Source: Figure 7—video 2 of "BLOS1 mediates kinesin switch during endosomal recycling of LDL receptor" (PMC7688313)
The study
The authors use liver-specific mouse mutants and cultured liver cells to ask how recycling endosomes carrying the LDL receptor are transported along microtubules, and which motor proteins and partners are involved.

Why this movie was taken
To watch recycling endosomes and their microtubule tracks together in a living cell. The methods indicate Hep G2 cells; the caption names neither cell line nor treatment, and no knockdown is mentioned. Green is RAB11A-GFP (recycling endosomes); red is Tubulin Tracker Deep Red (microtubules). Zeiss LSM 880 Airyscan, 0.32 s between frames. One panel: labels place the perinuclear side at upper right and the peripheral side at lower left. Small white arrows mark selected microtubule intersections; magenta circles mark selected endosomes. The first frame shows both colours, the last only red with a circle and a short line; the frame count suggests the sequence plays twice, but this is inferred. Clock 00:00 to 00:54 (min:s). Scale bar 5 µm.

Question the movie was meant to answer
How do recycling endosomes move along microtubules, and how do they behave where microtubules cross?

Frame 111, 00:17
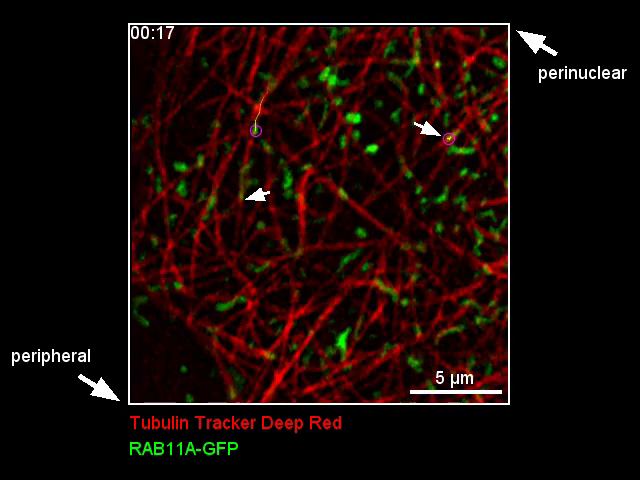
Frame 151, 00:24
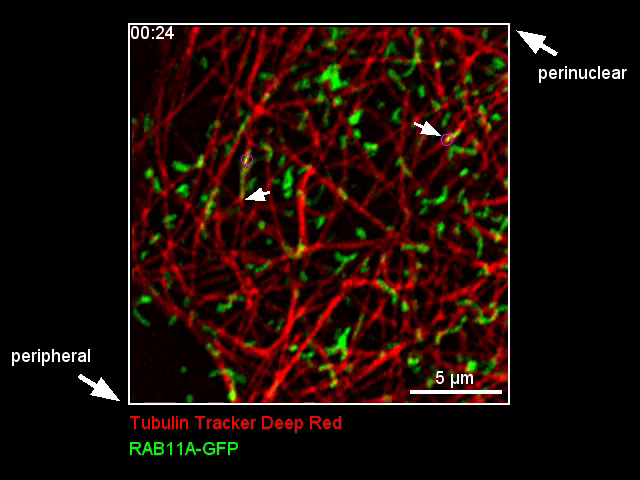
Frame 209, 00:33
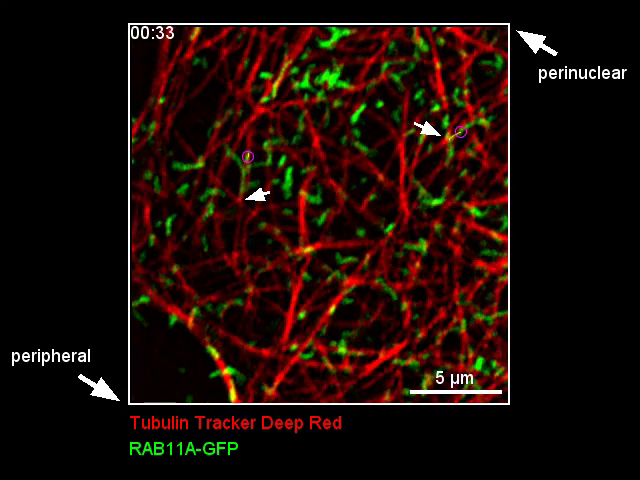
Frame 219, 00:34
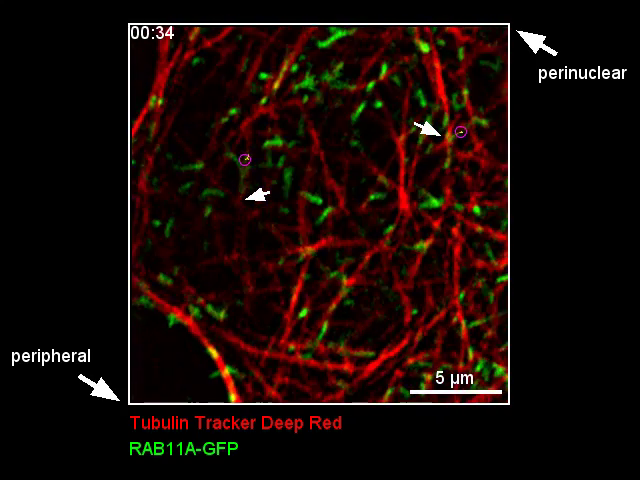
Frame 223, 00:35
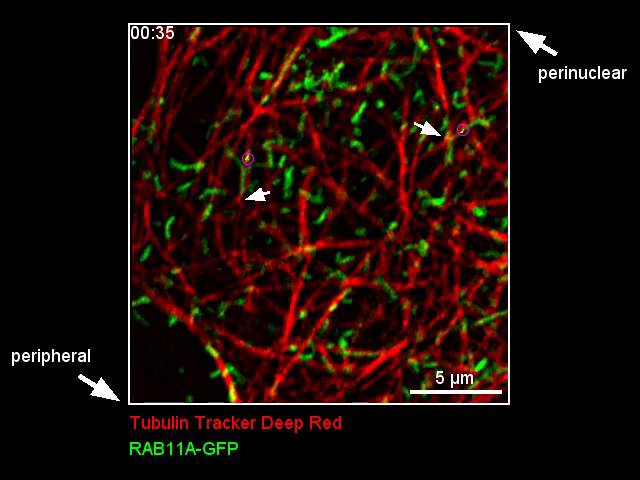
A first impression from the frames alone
An unmarked tubule leaves its bundle obliquely and meets another RAB11A tubule: a candidate track switch. Seen: from 00:00 to about 00:21 a short RAB11A tubule lies along the vertical bundle. By 00:27 it is longer and straighter and lies obliquely off the bundle. By 00:30 to 00:33 it has shifted about 1 µm or more (eye estimate) and forms a V or Y with a bright neighbouring tubule. Its net speed is well below the runs of the marked endosomes. Inference: one end was captured by a crossing filament and pulled the carrier off its first track, ending in contact or fusion. The marked endosomes give no clear track switch, so this carrier may be the best switching candidate in the movie. The last part overlaps the focus change, but the stretching and departure start earlier.

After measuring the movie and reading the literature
Recycling endosome changes microtubule track, meets another tubule
In one event in one cell, a recycling-endosome tubule that had rested at a microtubule junction for about 20 seconds moved front end first off its bundle onto a visible side microtubule and slid along it to a stationary neighbour, where its fate could not be resolved.

What cannot be tested here comes first: microtubule polarity, motors, depth and membrane mixing. This is one event in one cell, with no independent two-colour movie to repeat it, because the supplied Figure 7-video 3 is the same recording (49 of 49 frames).

The movement itself is real. For about 20 s a 1.4 µm RAB11A tubule is almost motionless, its upper half on a thick microtubule bundle. The red-only replay shows a thinner filament diverging there, and the tubule's lower half already points towards it. It began astride a junction, so the first reader's 'on the bundle' needs correcting, and no first capture is seen. At about 22 s its tip withdraws and it lies along the bundle, but in poor focus. From 24 s the lower end runs down the diagonal at 0.31 µm/s while the upper end moves at 0.06 µm/s; the tubule reaches about 1.7 µm, and its rear then leaves the bundle at 0.21 µm/s.

Drift is at most 0.3 px and focus is steady from 24.3 to 33 s, although the launch coincides with a focus step. The tubule lies on the diagonal ridge in 28 of 28 frames, and within 1 px of where that ridge was before the move. In this dense network 3-5% of random segments look as filament-like. I infer a track change led by one end. A crossing, a branch and a filament peeling from the bundle look alike in one plane.

The ending is unresolved. The tip meets a punctum and a bright stationary tubule, forms a V by 30-34 s, and disappears around a focus dip. About half its signal is unaccounted for, and the answer changes with normalisation. The neighbour then extends an arm and a tubule leaves at about 0.75 µm/s. The neighbour's rise and its later fall are each ordinary (17.5% of shifted regions); together they are uncommon (1.75%), but that test was chosen afterwards. Fusion, pass-over and focus loss all fit.

The paper reports pausing at intersections followed by passage or reversal, and its model has cargo continuing on the same microtubule; it does not describe this carrier. The nearest paper opened shows endolysosomes pausing and switching at crossings. What remains new is a single RAB11A tubule whose two ends can be followed through such a change. A scan found six other vacated sites, untraced, so how common this is remains unknown. Fast 3D imaging with photoactivated RAB11A would settle the ending.

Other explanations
1. A different oblique object comes into focus: about 0.07. For: focus step at 24 s. Against: continuous motion through 9 s of steady focus; the rear visibly leaves the bundle.
2. A moving filament drags it, or passive swing: about 0.04. Against: the ridge stays within about 1 px from 19 to 54 s while the tubule slides along it.
3. It was attached to the diagonal all along and only overlapped the bundle: about 0.09. For: lower half towards the diagonal from time 0; the ridges are not resolved above y about 166. Against: the upper half followed the bundle for 20 s, and the whole tubule lay along it at about 22.4-23.7 s.
Ending, fusion: combined signal is steady to 31.5 s (about 3500), about 3000 after merging, against about 2550 if the tubule's roughly 950 units had simply vanished, then about 2400 after the right-hand tubule leaves. Against fusion: about 500 units are missing. The neighbour's 13% rise and 25% fall are each matched or exceeded by 17.5% of 400 shifted regions; both together by 1.75%, a test chosen after seeing the event. The result also changes with the normaliser: with local normalisation the signal is fully kept through 35 s and drops after refocus.
Ending, pass-over: the tubule slides across the neighbour and is the one that leaves. It fits the same numbers.
Ending, loss from focus: explains the missing units and the coincidence with the 35 s dip; does not by itself explain the signal retained.

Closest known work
Nearest: PMC5482975 (opened, passages). Endolysosomes pause and then switch, pass or reverse at microtubule intersections, with z-changes in 6 of 10 switches; it cites Bálint et al. 2013 (not opened). Same: pause then move onto a crossing microtubule. Left as new: a RAB11A tubule rather than an endolysosome, with both ends followed.
PMC6013701 (opened, passages): rod-shaped mitochondria change length in transport when front and rear speeds differ. Same: end-speed mismatch. Differs: organelle; no junction in the passages read.
PMC9359993 (opened, passages): Rab11 vesicles kiss-and-run with SNX1 sorting endosomes through FERARI. Same: approach, dwell and departure of Rab11 carriers. Differs: partner identified there; one colour and no proof of mixing here.
PMC9081326 (opened, passages): KIF13A and recycling-endosome review; no track switching in the passages returned.
PMC7688313: source paper, see above.

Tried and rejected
Automated end tracking failed in focus dips, at 16.6-20.5 s (it picked one fragment) and after contact, where the lead end was capped at 2.6 µm; lead speed is therefore quoted only for 24-26 s. The 20-23 s speed fit (-0.3 µm/s for both ends) reflects this fragmentation and is not used. Mass balance for fusion depends on the normaliser and does not decide. A second switch candidate (x 335-425, y 225-345) was not clear. Searches found no direct match for recycling-endosome track switching or tubule-tubule relay; the search covers titles and abstracts only.

